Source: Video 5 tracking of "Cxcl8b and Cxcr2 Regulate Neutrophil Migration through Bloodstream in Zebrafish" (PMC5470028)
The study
The authors injure the tails of living, anaesthetised zebrafish embryos about 56–58 hours old, with a severe cut (including a little caudal muscle) or a mild one (fin only), and test the roles of Cxcl8a, Cxcl8b and the receptor Cxcr2 in neutrophil migration.

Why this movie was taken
It belongs to the Cxcr2 inhibition experiment. A Tg(BACmpx:GFP)i114 embryo, with green neutrophils, received severe damage and, if the identification is right, was kept in 5 µM SB225002 (Cxcr2 inhibitor) from 30 min before cutting. Single view, described as a zoom of the caudal hematopoietic tissue; the arrowhead was added to mark tracked neutrophils. The clock runs from 00:00:00 to 00:04:55 over 58 frames (about 5 s apart; the methods state 4 s). Hours after damage and scale are not given.

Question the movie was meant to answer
How many neutrophils pass through the vasculature in this region during about 5 min after severe damage with the inhibitor present?

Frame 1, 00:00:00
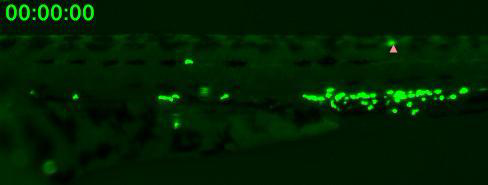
The neutrophils of this zebrafish embryo are mostly still housed in their reservoir, the caudal hematopoietic tissue (CHT), where GFP driven by the mpx promoter marks them. They pack a band along the ventral tail just behind the tapering yolk extension, some rounded and some elongated, many too crowded to count singly. In zebrafish of this age, the CHT lies between the caudal artery and vein and is threaded by a venous plexus, so a released neutrophil can crawl through tissue toward a wound or enter the blood and be carried.

Wounded tissue is known to produce Cxcl8, which neutrophils sense partly through Cxcr2; other work links this signal to their leaving the CHT. The experiment asks how many still travel through vessels after severe damage when SB225002, probably present here, blocks Cxcr2. The cut itself is out of view, presumably tailward.

A few neutrophils are already outside the CHT, scattered along the trunk. The tracked one sits near the dorsal edge of the tail, far from the main band, perhaps in an intersegmental or dorsal longitudinal vessel, though no vessel is labelled. One frame cannot separate circulating from resident cells, nor show that the inhibitor is acting.

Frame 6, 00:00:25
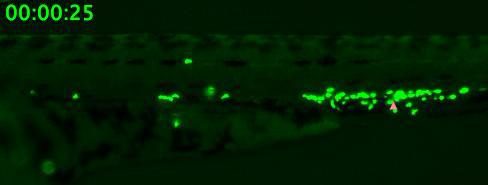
The tracked neutrophil has dropped from the dorsal trunk into the CHT, probably through an intersegmental vein. By 00:00:05 it has left its dorsal site, and an extra neutrophil sits directly ventral to that site, on a dense CHT cluster that lacked it before. Nine or so cell widths within 5 s is possible in blood but not by crawling. Intersegmental veins drain into the caudal vein in zebrafish, so this looks like a circulating cell returning, not one leaving the reservoir. The descent itself falls between frames, so their identity is very likely rather than proven.

By 00:00:10 the cell has slipped about one cell width to the ventral side of the cluster. It then holds there, shifting headward by less than half a cell width up to 00:00:25. Venous blood would sweep a loose cell onward, so it is probably held by adhesion to the endothelium or lodged in a narrow sinusoid.

Further headward, a blurred, out-of-focus neutrophil above the yolk extension drifts about one cell width tailward, by crawling or slow transport. Most other neutrophils stay put, so the reservoir is largely retained over this interval. That fits Cxcr2 blockade but cannot show it without an untreated comparison.

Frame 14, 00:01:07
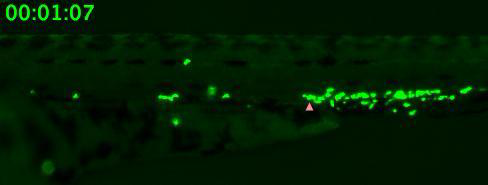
The tracked neutrophil breaks away from the cluster and travels headward along the ventral side of the CHT, most likely in the venous plexus or caudal vein. It stays held until about 00:00:31, then appears as a separate, smeared cell at 00:00:36 and 00:00:41, about five cell widths further on. Its marker covers roughly 15 cell widths in 42 s and ends at the headward tip of the CHT, where a faint streak several cell widths long shows fast movement. The average is well over ten times the usual speed of crawling neutrophils (around 10 µm/min), so blood must be carrying it.

The pace is uneven: a hold of some 20 s, a jump, a slower stretch around 00:00:51 and then renewed speed. Brief adhesion to the endothelium, or squeezing through narrow, branching sinusoids, could cause this. Between the jump and the tip the cell merges with resident neutrophils, so that part of the path rests on the authors' tracking.

Most resident neutrophils hold their places. This passage shows transport away from the presumed wound, not recruitment toward it. Since the cell probably came in from the dorsal trunk, it is more likely a circulating neutrophil passing through than one newly released here.

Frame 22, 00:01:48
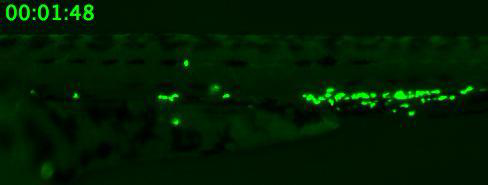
The tracked neutrophil has left the CHT in the venous stream and is carried out of view headward. Its marker covers about 50 cell widths in 36 s, roughly four times its average pace beside the CHT, and faint smears near several marked positions support the track. The path runs dorsal to the yolk extension, where the posterior cardinal vein continues the caudal vein. Faster travel there fits release from the narrow, branching plexus into a wider vessel. If the cell is about 10 µm across, this is only some 13 µm/s, below the 60 µm/s maximum used for red cells in the caudal plexus at 32 h [PMC5054008], so repeated wall contact or weak flow is likely.

The clearest pause is at 00:01:12–00:01:18, when the marker advances about one cell width. It lies beside a small, faint neutrophil that was already visible there and stays behind, so some of the pause may be confusion between the two. A slower step follows at 00:01:28–00:01:33. By 00:01:48 the tracked cell has gone, probably toward the heart.

Meanwhile the dorsal trunk neutrophil rounds up, and the blurred one shifts by less than a cell width. The reservoir shows no obvious loss. One vascular passage is complete, so circulation is working, but this alone does not show mobilisation or its blockade.

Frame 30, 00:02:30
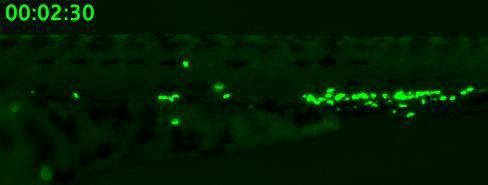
Vascular traffic through the CHT pauses: no further marked neutrophil passes in these 42 s, and no other brief streak crosses the vessel region. Passages are therefore sparse here, as reduced mobilisation under Cxcr2 blockade would predict, but one gap this short could also be chance, and a dim, fast cell could be missed.

Most of the reservoir stays in place, but its cells are not inactive. At the tailward end of the CHT, a large elongated body continues to pull apart into two lobes that now barely touch. These are probably two overlapping neutrophils separating; a slow division is possible. The ventral-most CHT neutrophil stretches out, the dorsal trunk cell becomes rounder, and the blurred cell above the yolk extension edges tailward by less than a cell width. Such slow changes fit actin-driven probing or crawling, so the inhibitor, if present, has not abolished basal motility.

A faint neutrophil over the yolk toward the head brightens gradually through the interval, with little movement. It lies close to where the tracked cell was last marked, so a link cannot be excluded, but brightening over tens of seconds suits a cell coming into focus better than one delivered suddenly by blood.

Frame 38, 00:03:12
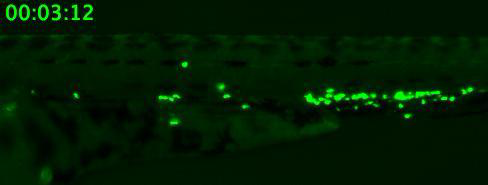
No neutrophil is seen travelling through the vessels in this interval either, and the reservoir stays nearly intact. The marker-free gap is now about 84 s, so departures look sparse, though without an untreated comparison this still does not show Cxcr2 blockade.

The main activity is slow migration. Just dorsal to the yolk extension, headward of the CHT, a barely visible neutrophil brightens steadily while edging headward by about one cell width in 42 s. New GFP could hardly accumulate that fast, so the cell is probably moving up into focus from deeper tissue. Its pace suits crawling, perhaps along the wall of the posterior cardinal vein, which runs nearby; its smooth course argues against free flow.

The faint neutrophil over the yolk also drifts headward about one cell width, so it is not firmly lodged. The blurred trunk cell and the ventral-most CHT cell draw in from elongated to rounder shapes, as in cycles of protrusion and retraction, while a small neighbour of the latter fades, perhaps leaving focus.

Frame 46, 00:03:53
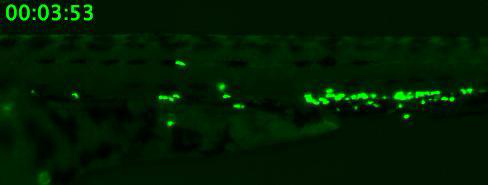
Individual neutrophils are now visibly crawling outside the CHT, while most of the reservoir holds its place. The dorsal trunk cell is round at first, then from about 00:03:27 pushes a front headward and stretches to roughly twice its length, its rear following only slightly. This is the polarised shape that actin-driven protrusion at the front produces.

The cell just dorsal to the yolk extension advances about one cell width headward. It lengthens and narrows at a waist, leaving a small bead behind, probably a trailing uropod, though a second cell beneath it is possible. This strengthens the earlier reading of crawling over passive drift. A neutrophil over the yolk instead pulls in its tailward end and rounds up, shifting headward by less than a cell width. Their neighbours stay still, so this is not tissue movement.

All three move away from the presumed wound, but three cells cannot show lost guidance. Inside the CHT, one neutrophil in the gap between two dense clusters shrinks and dims in place, probably sinking out of focus since nothing streaks away from it. Motility clearly persists, whatever the inhibitor does. No vascular passage is marked, extending the gap to about 125 s.

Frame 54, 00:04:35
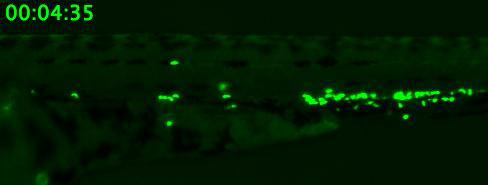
The crawling neutrophils now bring their rears up behind their fronts, while vascular traffic stays absent. The stretched dorsal trunk cell shortens as its tail end follows, and its body ends about one cell width further headward. Front extension has thus become net movement, probably through actin-driven protrusion followed by myosin-driven rear contraction.

The cell dorsal to the yolk extension draws in its trailing bead by about 00:04:09, making a uropod likelier than a second cell. It advances about one cell width, then from about 00:04:14 dims and sends a thin, faint process headward. GFP would not be lost that quickly, so the cell is probably turning into deeper tissue or squeezing through a narrow gap.

The reservoir mostly holds, though its headward-most cell reaches slightly forward. The neutrophil in the gap between two dense clusters fades almost away, while another toward the tailward end brightens, as cells moving through the depth of the tissue would. No marked passage has followed the first for about 167 s. Crawling outside the CHT shows that these neutrophils can still move, but says little about whether resident cells could leave, so sparse circulation cannot be credited to Cxcr2 blockade from this recording alone.

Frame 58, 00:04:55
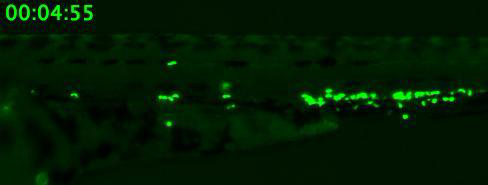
Most CHT neutrophils remain to the end of the recording, while cells outside the CHT keep crawling. The gap between two dense clusters is now empty: its neutrophil has faded out of view in place, so an unseen departure cannot be ruled out for this cell. The neutrophil just dorsal to the yolk extension shifts its body forward: its bright rear dims and its faint front process fills, so that by about 00:04:45 it has two similar lobes joined by a narrow waist. This redistribution favours squeezing through a narrow gap over simply sinking out of focus, though a change in depth could contribute. The dorsal trunk cell stretches again and tilts, edging headward by less than a cell width, as if starting another protrusion–contraction cycle. The blurred cell drifts slightly tailward and dims.

No passage has been marked for about 187 s, so the authors' marker follows one vascular transit in nearly 5 min, most likely including the initial dorsal cell. The paper's companion recording, probably the untreated embryo, has six marked neutrophils in the same time. That contrast fits reduced circulation under Cxcr2 blockade, with motility preserved. However, it compares one embryo with one, and here the only traveller seems to have been circulating already.

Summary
Neutrophils of this embryo use two modes of movement: transport in blood and slow crawling. Most remain in the caudal hematopoietic tissue (CHT), the reservoir threaded by a venous plexus. At 00:00:00 a marked neutrophil sits dorsally. By 00:00:05 it has gone, and an extra cell sits directly ventral on a CHT cluster, so it probably came down an intersegmental vein. It holds against the cluster until about 00:00:31, moves headward unevenly to the reservoir's tip by 00:01:07, accelerates, probably into the posterior cardinal vein, and has left by 00:01:48. No further passage is marked or seen.

Outside the CHT, neutrophils crawl. The dorsal trunk cell rounds by 00:02:30, stretches headward by 00:03:53, brings up its rear by 00:04:35 and stretches again by 00:04:55. A cell dorsal to the yolk extension brightens, advances and probably squeezes through a narrow gap. Inside the CHT, cells reshape: one body at the tailward end resolves into two, and some cells fade while others brighten. Motility therefore persists, and the reservoir shows no large loss, although crowding and focus could hide a few departures.

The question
One neutrophil passes through the vasculature, between 00:00:00 and 00:01:48. The dorsal cell at 00:00:00 is very likely this same cell: it vanishes just as the extra cell appears below it. Frames 00:00:00 and 00:01:07 show the marked cell, and the lack of passages up to 00:04:55 supports sparse traffic. Because it seems to arrive from the dorsal trunk, it was probably circulating already, not newly released here.

In the paper's companion recording, probably the untreated embryo, six neutrophils are marked in the same time, at least one entering from dorsal. One against six fits reduced circulation under Cxcr2 blockade. It cannot establish the inhibitor's effect: treatment is inferred, the time after injury is unknown, each recording shows one embryo, vessels are unlabelled, and the tracked cell is so faint beyond the CHT that other dim cells could be missed.

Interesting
1. The tracked neutrophil stops for some 20 s on entering the CHT, then moves in bursts, then about four times faster beyond it. It may adhere briefly to endothelium or lodge in narrow sinusoids. The stop and uneven pace are fairly certain, their cause is not. Faster imaging with labelled endothelium and red cells, plus selectin or integrin blockade, could separate these.

2. Neutrophils outside the CHT crawl in both directions: the dorsal trunk cell moves headward by a few cell widths, while the blurred cell drifts tailward by a similar amount. This could be patrolling without wound guidance. The movement is clear, its meaning is a guess from few cells. Longer tracking in uncut, cut and inhibited siblings would test it. Close neighbours barely move, suggesting differences in adhesion or activation, testable with an F-actin reporter.

3. The cell dorsal to the yolk extension becomes two-lobed, with a narrow waist, by 00:04:45. It could be crossing a vessel wall or tissue gap. I am moderately unsure, since depth changes could contribute. Confocal stacks with labelled endothelium and nuclei would decide.

